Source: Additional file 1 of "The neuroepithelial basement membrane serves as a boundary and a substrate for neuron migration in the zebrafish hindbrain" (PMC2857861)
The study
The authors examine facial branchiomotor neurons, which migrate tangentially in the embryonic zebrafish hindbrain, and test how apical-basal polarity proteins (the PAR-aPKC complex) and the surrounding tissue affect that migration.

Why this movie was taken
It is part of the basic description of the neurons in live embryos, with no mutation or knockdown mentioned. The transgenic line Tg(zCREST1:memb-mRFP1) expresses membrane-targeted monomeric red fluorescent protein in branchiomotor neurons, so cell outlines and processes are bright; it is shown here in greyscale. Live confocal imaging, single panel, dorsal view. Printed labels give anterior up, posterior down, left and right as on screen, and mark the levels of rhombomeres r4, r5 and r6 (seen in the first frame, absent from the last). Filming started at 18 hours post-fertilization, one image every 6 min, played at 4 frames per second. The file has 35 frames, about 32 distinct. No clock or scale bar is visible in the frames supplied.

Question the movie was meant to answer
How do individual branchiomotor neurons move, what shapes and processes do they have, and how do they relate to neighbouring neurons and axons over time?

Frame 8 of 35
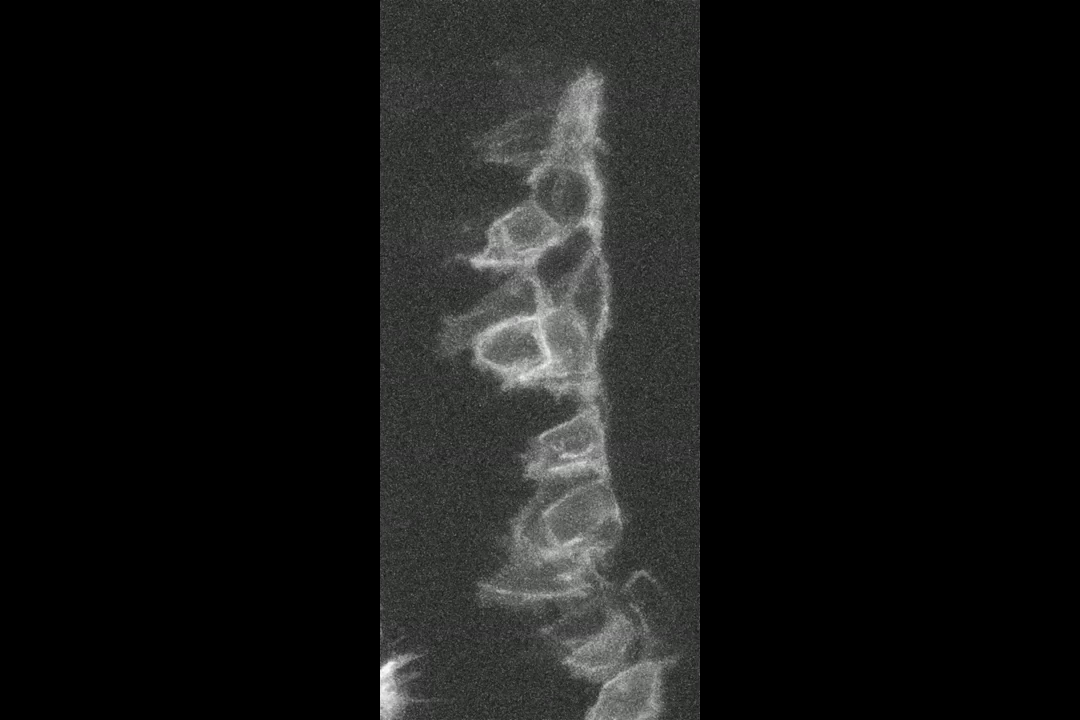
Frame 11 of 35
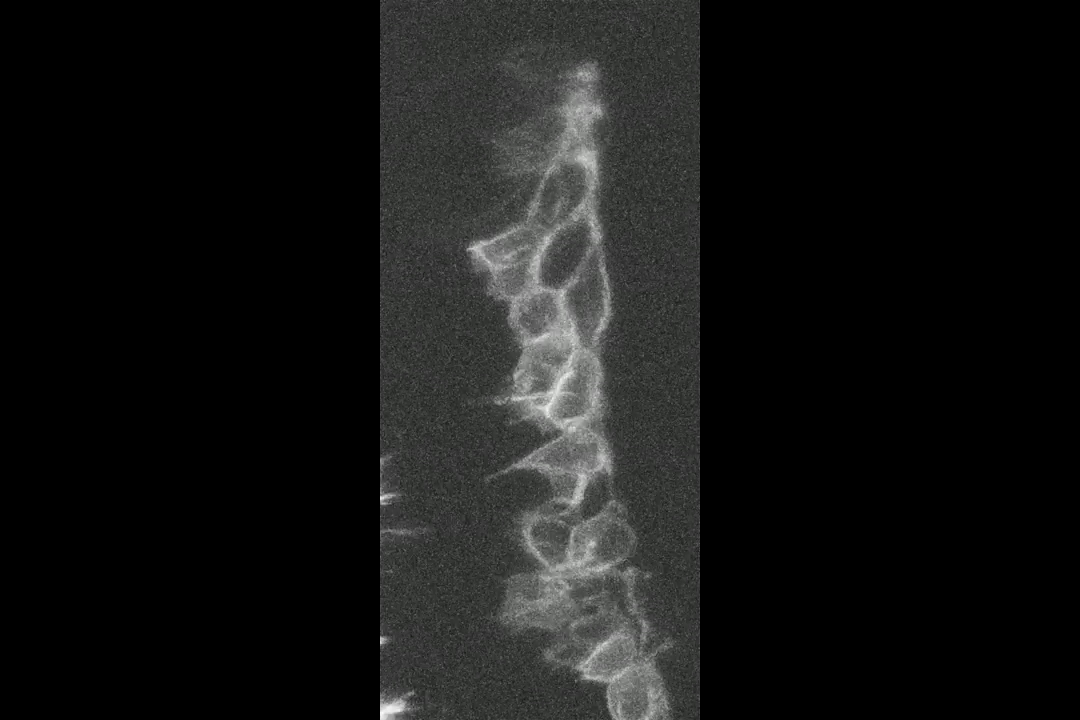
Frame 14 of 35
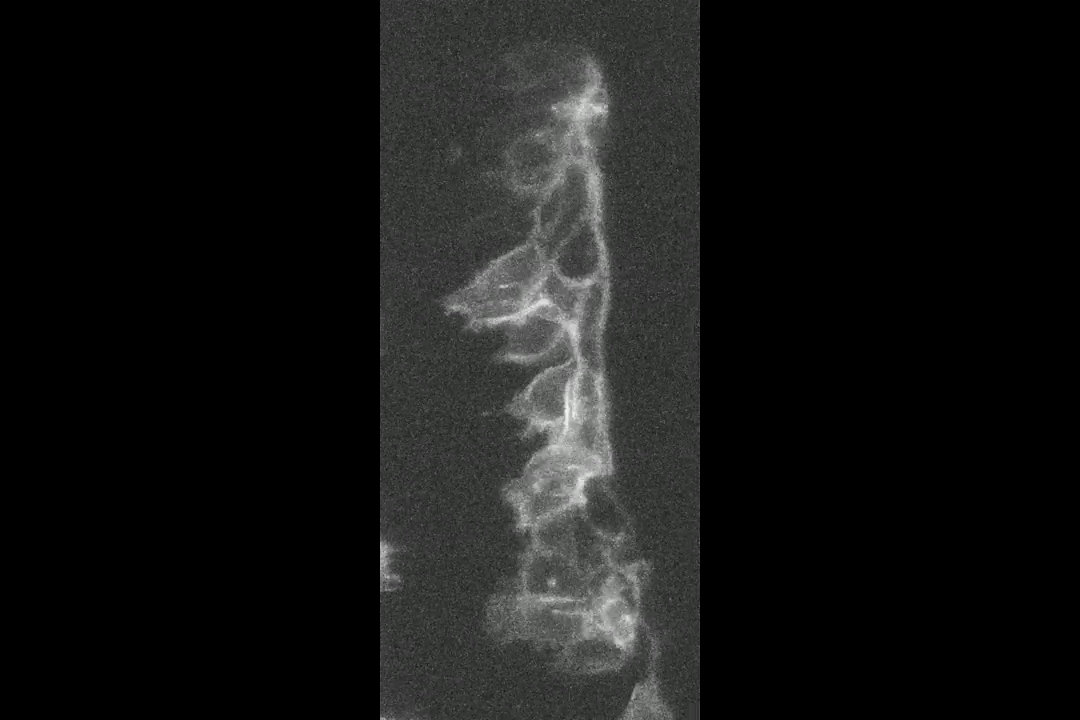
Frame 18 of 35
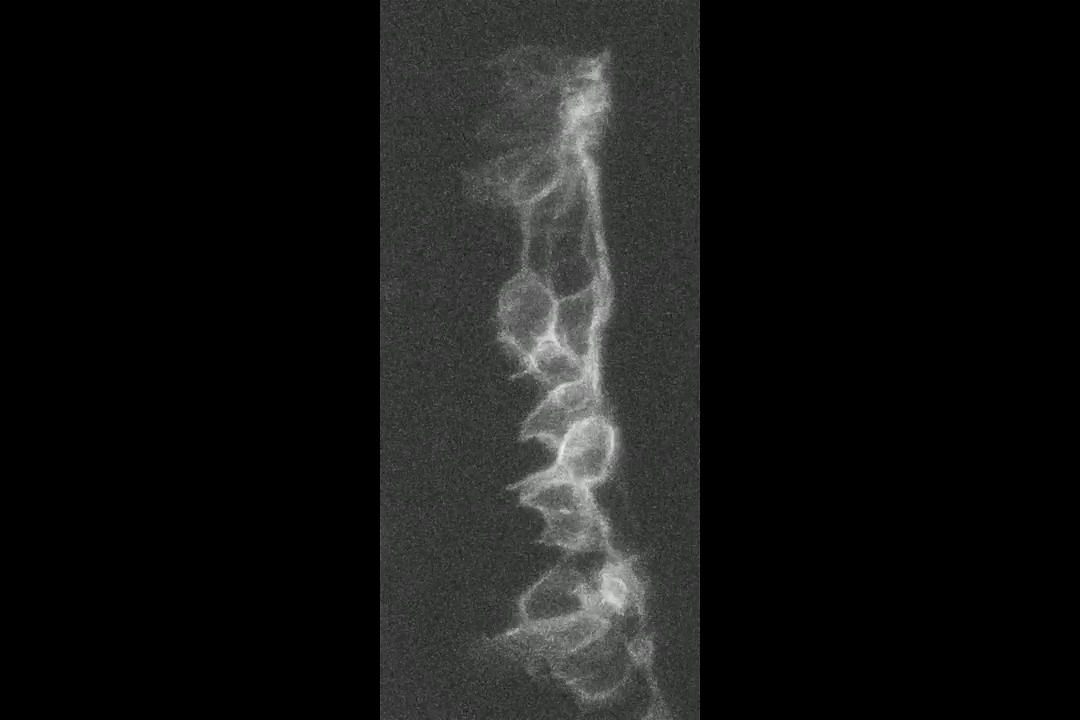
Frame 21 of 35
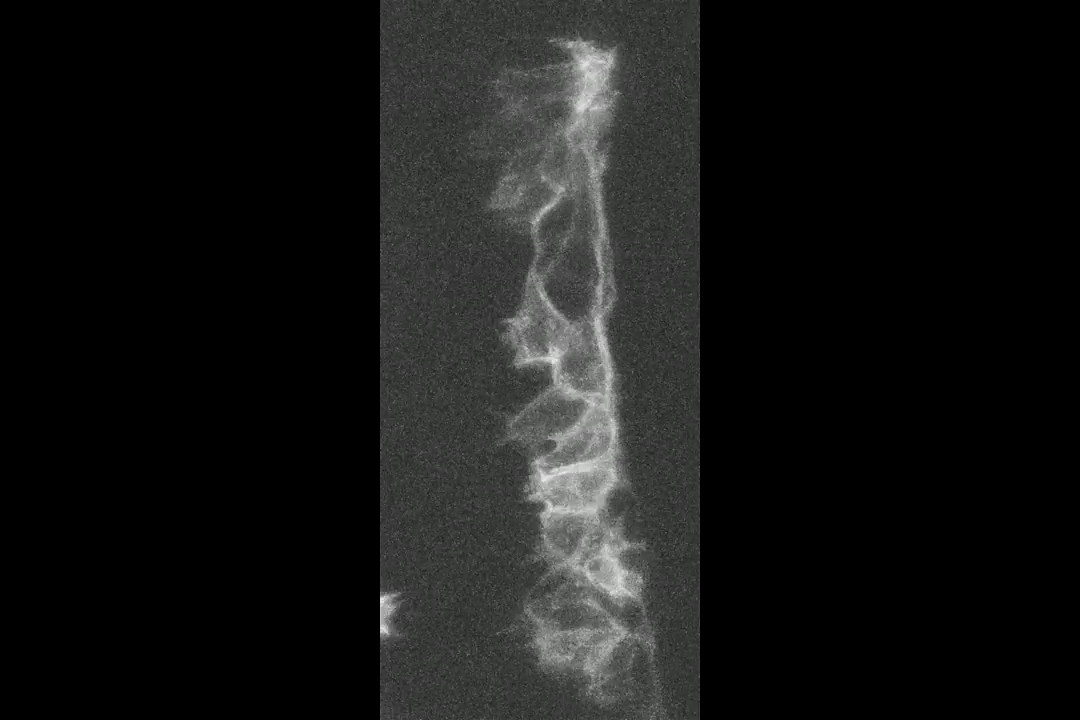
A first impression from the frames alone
A long border closes onto the fibre as the soma leaves, perhaps a trailing axon forming by collapse of a stretched cell. Frames: the bright axial border seen in frame 13 is not simply lost. A bright line remains in frames 14-16, lies closer to the outer fibre in frame 17 and merges with it by frame 18, while a bright oval soma gathers at the posterior end. Inference: border and fibre may be the two sides of one stretched neuron that closes into a thin process as its soma moves out. Zippering of two separate axons is the main alternative. Either reading revises my note that the border was dissolved within one interval.

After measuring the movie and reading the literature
Bright line moves beside an axon bundle
In one event in a live zebrafish hindbrain, a bright membrane line beside migrating neurons moves sideways over about 30 minutes until it cannot be told apart from the nearby axon bundle, but the film does not show that a stretched cell collapsed into an axon.

The deciding tests, single-cell labels and z-sections, are not available in this file, so cell ownership and mechanism stay open. What follows rests on one event.

Facial branchiomotor neurons move down the zebrafish hindbrain beside a bundle of their own axons. The second movie shows both columns with the bundle lateral to the cells, so this is most likely the right column. The first reader saw a bright border in r5 approach the bundle from frame 13 and merge by frame 18, and proposed one stretched neuron closing into a trailing axon.

The sideways movement is seen. Spacing goes from 38.5 px at frame 13 to 26.5, 16.5, 19 and 8.5 px while the bundle stays within about 10 px; one peak remains at frame 18. Narrowing had begun before frame 13.

The single-cell reading is not supported. A cross-wall divides the slender profile into two at frames 11-14, at 5.5-13.4 times noise, although it weakens with time and an extra unexplained peak crosses the upper profile at frame 13. The posterior oval fits the lower profile. The border also divides at frames 13-15, with only the fibre-side line moving. A labelled compartment lies between, and the slot beside the fibre is about as wide in frames 18-20 as at frame 13.

Did the line join the bundle for good? Signal centred on the bundle about doubles at frames 17-20, and rows above do not show this. But it falls by frames 23-25 to the level of frames 7-9. Convergence is shown; lasting incorporation is not.

My preferred account, inferred at about 0.5, is that membranes came apart as somata rearranged and the fibre-side ones were pressed onto the bundle. A process crossing in depth (0.25), axon zippering (0.15) and the first reader's collapse (0.1) remain.

It did not fully repeat. In the second movie one of two columns has strands nearing from 62 to 18 px over about 84 min, widening again to 29 px one frame later; the other shows no clear case.

The source paper says these neurons appear to rappel, playing out axons, and crawl over one another. Figures 1, 2, 3, 5 and 8 do not show this event. Zippering is known in culture and trailing axons are established here. This is a modest new instance of known behaviour.

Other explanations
(a) One stretched neuron collapses into its trailing process, its soma becoming the posterior oval: about 0.1. For: X is brighter inside than the hole and narrows; the partial S2 likeness. Against: the X/Y wall in F11-14. The weaker form, X alone thinning while its soma leaves another way, is not excluded. The wall's fading by F14-15 leaves some room for (a). 
(b) Zippering of two existing axons: about 0.15. For: the line is fibre-like, and in F15-17 the slit is closed at its posterior end (y about 350-365) while open above. Against: in F11-13 the line is a shared cell border and then divides; no lasting gain in bundle signal. 
(c) Depth change, or a process crossing in front of a cell in projection: about 0.25. For: the paper says cells crawl over each other; the gain is transient; projection or single section is not stated in what I read. Against: stepwise intermediate positions in F14-17. 
(d) Noise, drift, repeated frames: rejected (and the control rows).

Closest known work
Nearest: PMC2857861 (opened by passages), same movie: axons laid behind moving cells, cells crawling over axons. Left over: one measured event of a dividing border and a line converging on the bundle. 
PMC5478281 (opened by passages): axon-shaft zippering in mouse olfactory explants; similar geometry, in culture; says zippering has rarely been reported and in vivo imaging is difficult in mice. 
PMC5055392 (opened by passages): facial motor axons laid down behind somata; cites Wanner and Prince on follower somata contacting the pioneer axon through Cdh2; that paper was not found in searches and not opened. 
PMC4798406 (opened by passages): trailing axons; overlap in bulk labelling limits what is visible, so single cells were labelled by transplantation; concerns filopodia.

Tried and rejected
My first signal test (fixed zone x 585-625, 1,215-1,310 in F12-14 to 2,098-2,217 in F18-20) partly rises simply because the line enters the zone; the fibre-centred test with control rows replaced it and showed a local but transient rise. Watershed areas leaked and were dropped. A second closing strand sought in main frames 27-35 gave inconsistent peaks and is not counted. S2 left column searched, no clear case. Interior brightness suggests X is labelled, but haze from nearby membranes is not excluded.

